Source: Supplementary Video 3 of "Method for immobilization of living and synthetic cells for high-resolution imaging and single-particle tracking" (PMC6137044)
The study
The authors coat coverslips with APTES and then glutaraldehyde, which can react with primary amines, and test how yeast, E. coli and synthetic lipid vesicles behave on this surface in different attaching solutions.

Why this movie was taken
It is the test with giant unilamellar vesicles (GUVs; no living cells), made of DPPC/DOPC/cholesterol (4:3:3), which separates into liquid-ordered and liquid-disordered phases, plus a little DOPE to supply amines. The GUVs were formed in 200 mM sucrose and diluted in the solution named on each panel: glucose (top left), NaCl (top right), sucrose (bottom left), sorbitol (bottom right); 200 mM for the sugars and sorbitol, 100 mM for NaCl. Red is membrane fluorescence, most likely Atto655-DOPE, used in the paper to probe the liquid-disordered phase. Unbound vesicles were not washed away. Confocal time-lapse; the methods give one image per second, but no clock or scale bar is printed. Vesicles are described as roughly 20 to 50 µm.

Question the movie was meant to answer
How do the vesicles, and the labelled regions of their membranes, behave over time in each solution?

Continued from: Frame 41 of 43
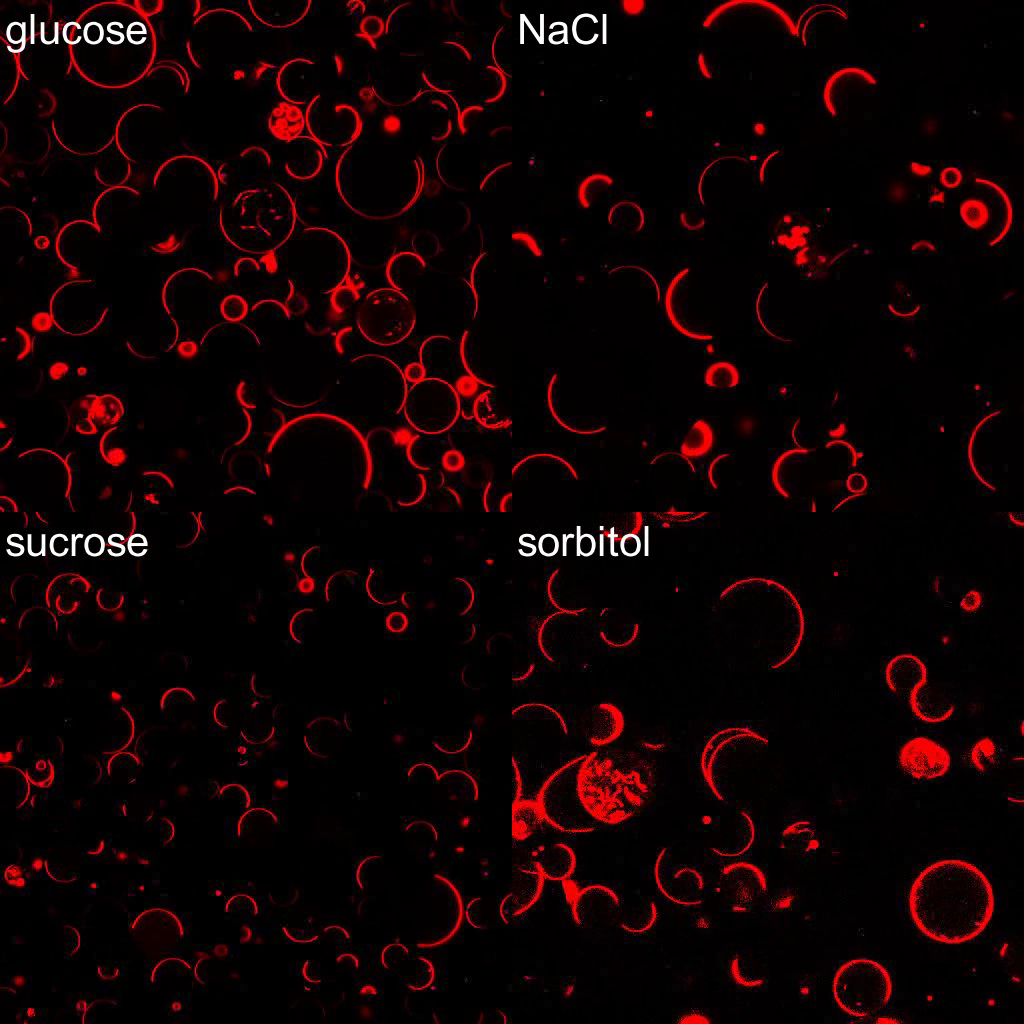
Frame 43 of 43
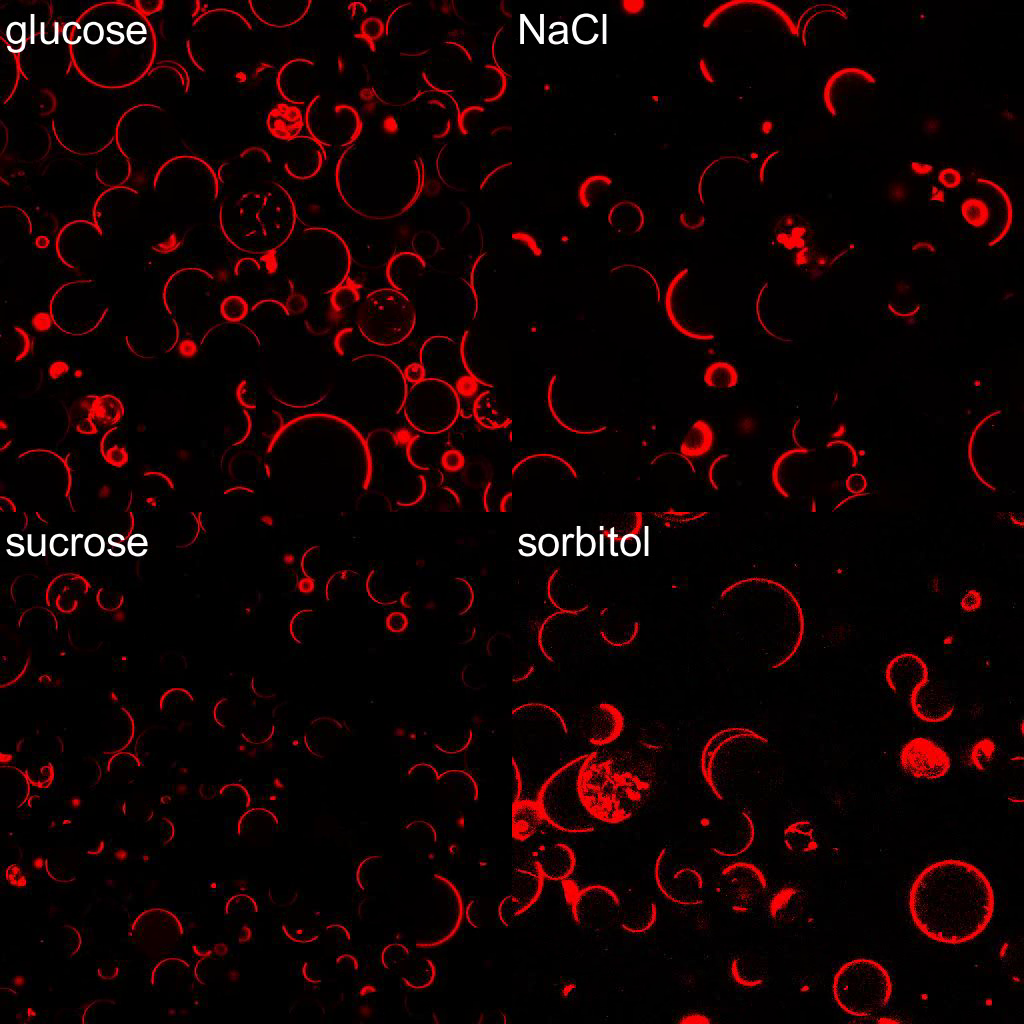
The packed sorbitol compartment stays rounded for two more seconds, and its wall now bows toward its neighbour by about an eighth of its length. Its coiled labelled membrane keeps rearranging without spilling out, which weakens rupture; a pressure difference, lost adhesion at the wall, or a roll remains possible.

Vesicles are still arriving. In sorbitol, a faint smear beside a fixed arc brightens into a broad labelled wedge, probably another cap entering the section, and the newcomer resting against a fixed arc stays there while its ring opens on one side. In glucose, the bright disc beside a crescent opens into a ring, the same early step of a vesicle passing through the section. A broken arc in sorbitol becomes a small ring carrying several separate labelled patches, which may be unmerged disordered domains or lipid stuck to the membrane.

In glucose, enclosed strands regroup again beneath a still outer membrane, while a bright disc shrinks to a wedge, probably by turning or shifting in depth. The NaCl patch remains unmerged.

Over the whole recording, most large vesicles and caps held still in every solution, consistent with attachment. A few slipped, glided or turned, two caps merged, and much enclosed membrane stayed mobile, so stillness alone does not prove amine bonding.

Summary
These cell-free vesicles enclose sucrose within a bilayer that has separated into two fluid phases. Atto655-DOPE, the likely label, marks disordered caps, and unlabelled outline is presumably ordered membrane. DOPE amines could bond to glutaraldehyde on the glass, while gravity should pull vesicles down in glucose, NaCl and sorbitol but barely in sucrose. Most caps were already large at the start, but in sucrose two caps on one vesicle drew together and merged at about 12 s.

Over about 42 s, most large vesicles kept position and cap direction in every solution. Exceptions include a sorbitol vesicle that slipped by over a quarter of its diameter at about 17 s, an NaCl vesicle that glided by about 0.4 diameters, a sucrose cap that swung by over 100°, and a sorbitol body that vanished at about 33 s after staying still throughout. Newcomers kept entering the section, at least as often in sucrose as in sorbitol and also in glucose, often going from disc or thick ring to arc as a capped vesicle changing depth would. Enclosed membrane kept rearranging in glucose and sorbitol. From about 27 s, the wall of sorbitol's packed compartment bowed steadily toward its neighbour.

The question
The movie answers this partly. Frames 1, 12, 24, 35 and 43 show most large vesicles holding still. Among those I could follow, most in NaCl, sucrose and sorbitol moved by no more than a few percent of their diameter. A free vesicle 20 µm wide should wander about 1–2 µm, up to a tenth of its width, in 42 s, so position favours adhesion, most clearly in sucrose, where weight hardly presses vesicles down. Steady cap direction says less, because such a vesicle would turn thermally by only several degrees. In crowded glucose, large vesicles crept by 2–10% of their diameter, perhaps by jostling. Frames 18, 24 and 34 show that stillness can end. Membranes stay phase-separated and fluid throughout: caps merge (frames 12–13) and patches slide, with no difference clearly attributable to solution. The movie cannot show amine bonding or rank the solutions: there is no wash or uncoated glass, vesicle density differs, and the contact plane is not shown.

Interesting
1. Domains move over still vesicles. In sucrose, two caps close a gap of nearly 60° to 30° and then join within a second (frames 5–13). In NaCl, two patches slide 20–40° the same way round one vesicle while its cap stays fixed (frames 1–43); mobile domains are likelier than gliding vesicles, given the merger elsewhere. Three-dimensional stacks with a second dye filling the lumens would separate them.

2. Two NaCl vesicles travel sideways while neighbours stay still: a small thick-rimmed one by over half its diameter (frames 1–43), a larger one by about 0.4 (mostly frames 24–38). Weak tethers, rolling or local flow could explain it. Tracking them with beads, with and without DOPE or glutaraldehyde, would test this.

3. Sorbitol's shared wall is flat to frame 24, then bows to about 6% of its length by frame 35 and an eighth by frame 43. The steady rise suits a growing pressure difference or spreading loss of adhesion better than a sudden roll, but a slow roll could mimic it, so confidence is moderate at best. Fast stacks during controlled osmotic shifts would help.

